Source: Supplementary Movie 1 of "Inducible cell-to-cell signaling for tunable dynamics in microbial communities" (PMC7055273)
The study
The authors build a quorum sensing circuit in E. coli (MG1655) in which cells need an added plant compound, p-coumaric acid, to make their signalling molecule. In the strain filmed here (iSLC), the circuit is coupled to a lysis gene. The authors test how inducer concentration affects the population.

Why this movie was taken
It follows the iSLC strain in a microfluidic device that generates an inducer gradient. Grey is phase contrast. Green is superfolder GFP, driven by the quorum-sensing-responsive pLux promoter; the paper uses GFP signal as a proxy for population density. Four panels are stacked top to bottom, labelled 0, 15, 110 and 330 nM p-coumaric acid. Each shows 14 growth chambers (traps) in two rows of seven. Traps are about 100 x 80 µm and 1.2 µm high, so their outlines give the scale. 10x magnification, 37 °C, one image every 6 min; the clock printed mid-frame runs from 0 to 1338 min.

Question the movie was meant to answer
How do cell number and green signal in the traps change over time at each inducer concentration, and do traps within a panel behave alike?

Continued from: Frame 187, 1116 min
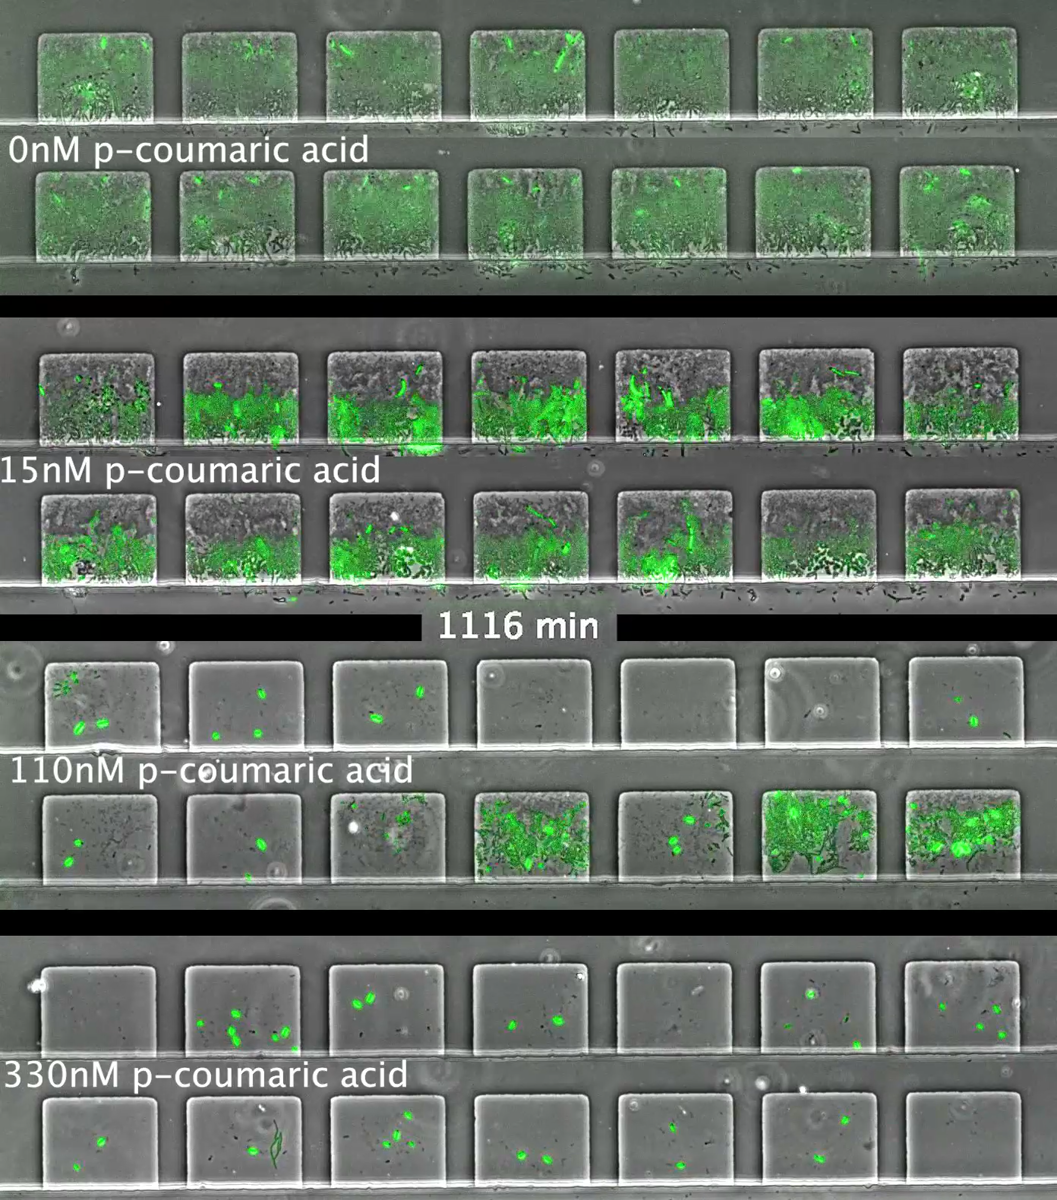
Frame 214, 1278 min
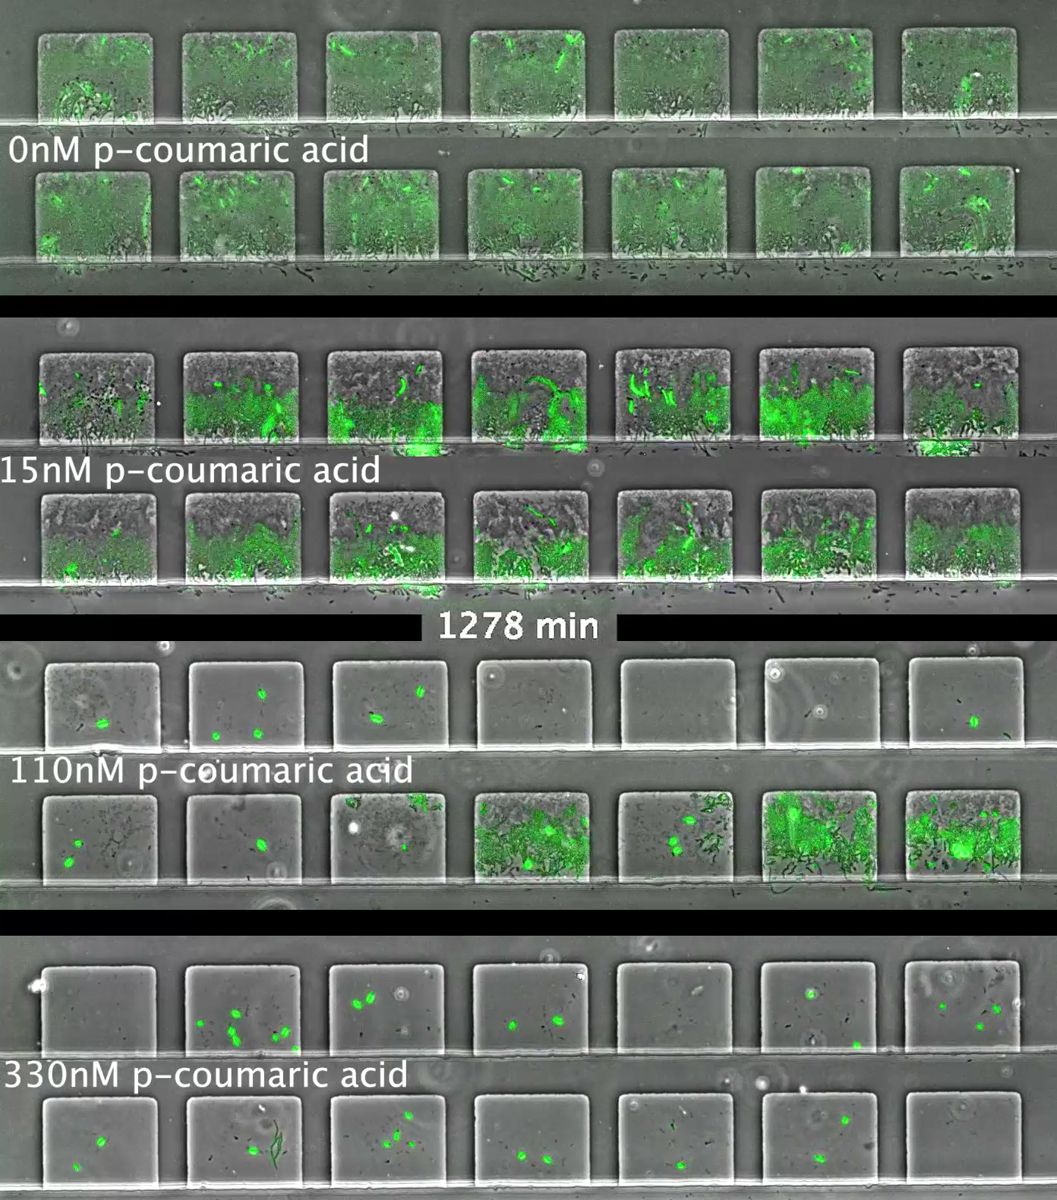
At 110 nM, founding a new population is not enough to sustain it. In the first upper trap, the deep-corner cells turn bright and rounded by about 1164 min and then vanish one by one by about 1250, which fits lysis better than washout. Such a small group probably made little shared signal, so high precursor may let cells kill themselves almost locally. A long-arrested bright body there also loses its sfGFP over about 30 min, leaving a dark rod. The sixth lower population clears its deep corners while rods spread toward the channel and filaments hang out of the trap; the seventh fills, then loses its deep half near 1220 to 1250 min, resembling the 15 nM pattern. Cells in the fifth barely expand, appearing long and tangled.

At 15 nM, the seventh lower band breaks up around 1170–1200 min and refills by 1278. The sixth lower refills and brightens, then opens gaps again. The first lower population breaks up, then refills as a layer with less than half its earlier sfGFP; the first and seventh upper also dim. Phases still differ.

The 330 nM traps lose a few more bodies without regrowth, and uninduced populations remain full, with no collapse.

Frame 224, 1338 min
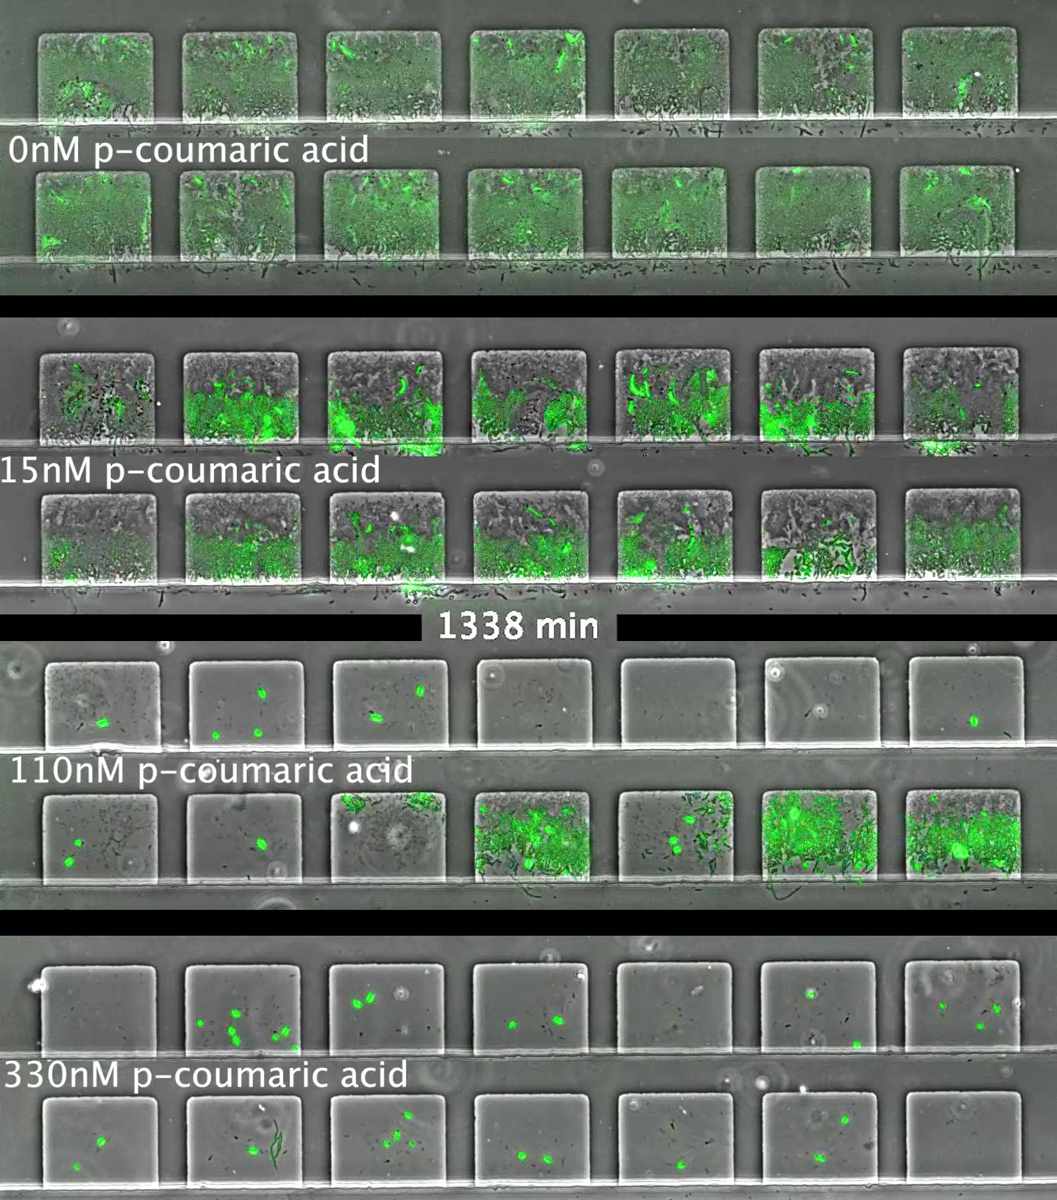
The sixth lower population at 15 nM is in a full collapse. Its gaps spread from the deep half into the channel-side band until only separated clumps remain at 1338 min, about 250 min after its last low. The sixth upper population is also clearing its deep half, while the fourth lower band closes its gaps, so the traps end the movie still out of phase. The first lower population falls to about a quarter of its 1116 min sfGFP, yet its channel-side cells still move from frame to frame. These are living cells with little reporter, either early in regrowth or no longer driving the circuit.

At 110 nM, survivors are gaining ground. The fourth and sixth lower populations fill in and brighten, probably as density rebuilds signal. Rods multiply in the fifth, and the third's deep-corner clusters enlarge again. Most of the upper row remains nearly empty, so the outcome at this dose seems to depend on which traps retained viable founders.

The 330 nM bodies stay unchanged, with no recovery. Without inducer, gaps open in the sixth upper and second lower traps, probably through cell rearrangement, but both remain largely full.

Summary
These E. coli convert p-coumaric acid into a diffusible signal that, as it accumulates, should activate pLux and drive sfGFP and lysis. From 0 to 66 min, cells grow everywhere; without inducer, the brightest cells fade, probably by dilution. At 110 and 330 nM, sfGFP and cell-covered area turn down at 60 to 78 min in nearly every trap, sparse or crowded. At 15 nM, crowded traps turn first (78 to 114 min) and the two sparsest last (about 174 min). This fits a killing threshold that depends on density at 15 nM and is already exceeded by seeded cells at 110 nM and above. Thereafter, 15 nM populations clear their deep halves, keep bands beside the channel, and repeatedly regrow and collapse. The first two rounds run nearly in step, about 140 min apart, then traps drift out of phase; the sixth upper reaches lows near 378, 590 and 816 min. At 110 nM, most traps nearly empty, but rare survivors rebuild crowds in the lower row; the fourth fills by 714 min, breaks up from about 750 and regrows by 1338. At 330 nM, no population recovers. Uninduced traps stay mostly full and dim.

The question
Partly answered. The dose trend is clear: 0 nM fills and stays dim (96, 306, 1338 min); 15 nM brightens, lyses and persists as fluctuating bands (96, 306, 936 min); 110 nM thins early, then diverges; 330 nM falls to a few bright bodies, about 58 at 306 min and 26 at 1338. Traps behave broadly alike at 0 and 330 nM. At 15 nM they share pattern and timing until about 300 min, then pattern only, and at 110 nM they reach opposite outcomes (936, 1338 min). The two highest doses cannot be told apart by when killing starts. Cells are not counted one by one, panel display scaling is unknown, seeding is uneven and each dose has one panel, so exact thresholds and sfGFP levels remain unresolved. The signal itself is not imaged, and in another E. coli lysis circuit similar cycles arose without quorum-sensing genes, probably from plasmid amplification [PMC2912849].

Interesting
First, 15 nM cells die mainly at the deep end while channel-side bands persist. Signal retention could explain this, as could faster growth near medium; I am confident of the pattern, not the cause. Late in the movie the first lower and the first and seventh upper populations dim strongly, while the first and seventh still hold moving cells near the channel; loss of circuit function is one possibility. Varying flow or trap depth, and sequencing the dim cells, would help.

Second, rare 110 nM survivors often grow as filaments and rebuild crowds denser than most that first died, yet lyse again. This could mean partial tolerance or slow signal build-up from few founders; I am unsure. Recovering, sequencing and rechallenging them at matched density would tell.

Third, compact sfGFP-bright bodies stay in place for hours at 110 and 330 nM and do not grow. Two followed closely lost their sfGFP within about half an hour, leaving a dark rod, so they are probably arrested or dead but unburst cells that can leak late, and stable sfGFP overstates living density. Propidium iodide, a membrane-potential dye, inducer removal and a short-lived GFP would test this.

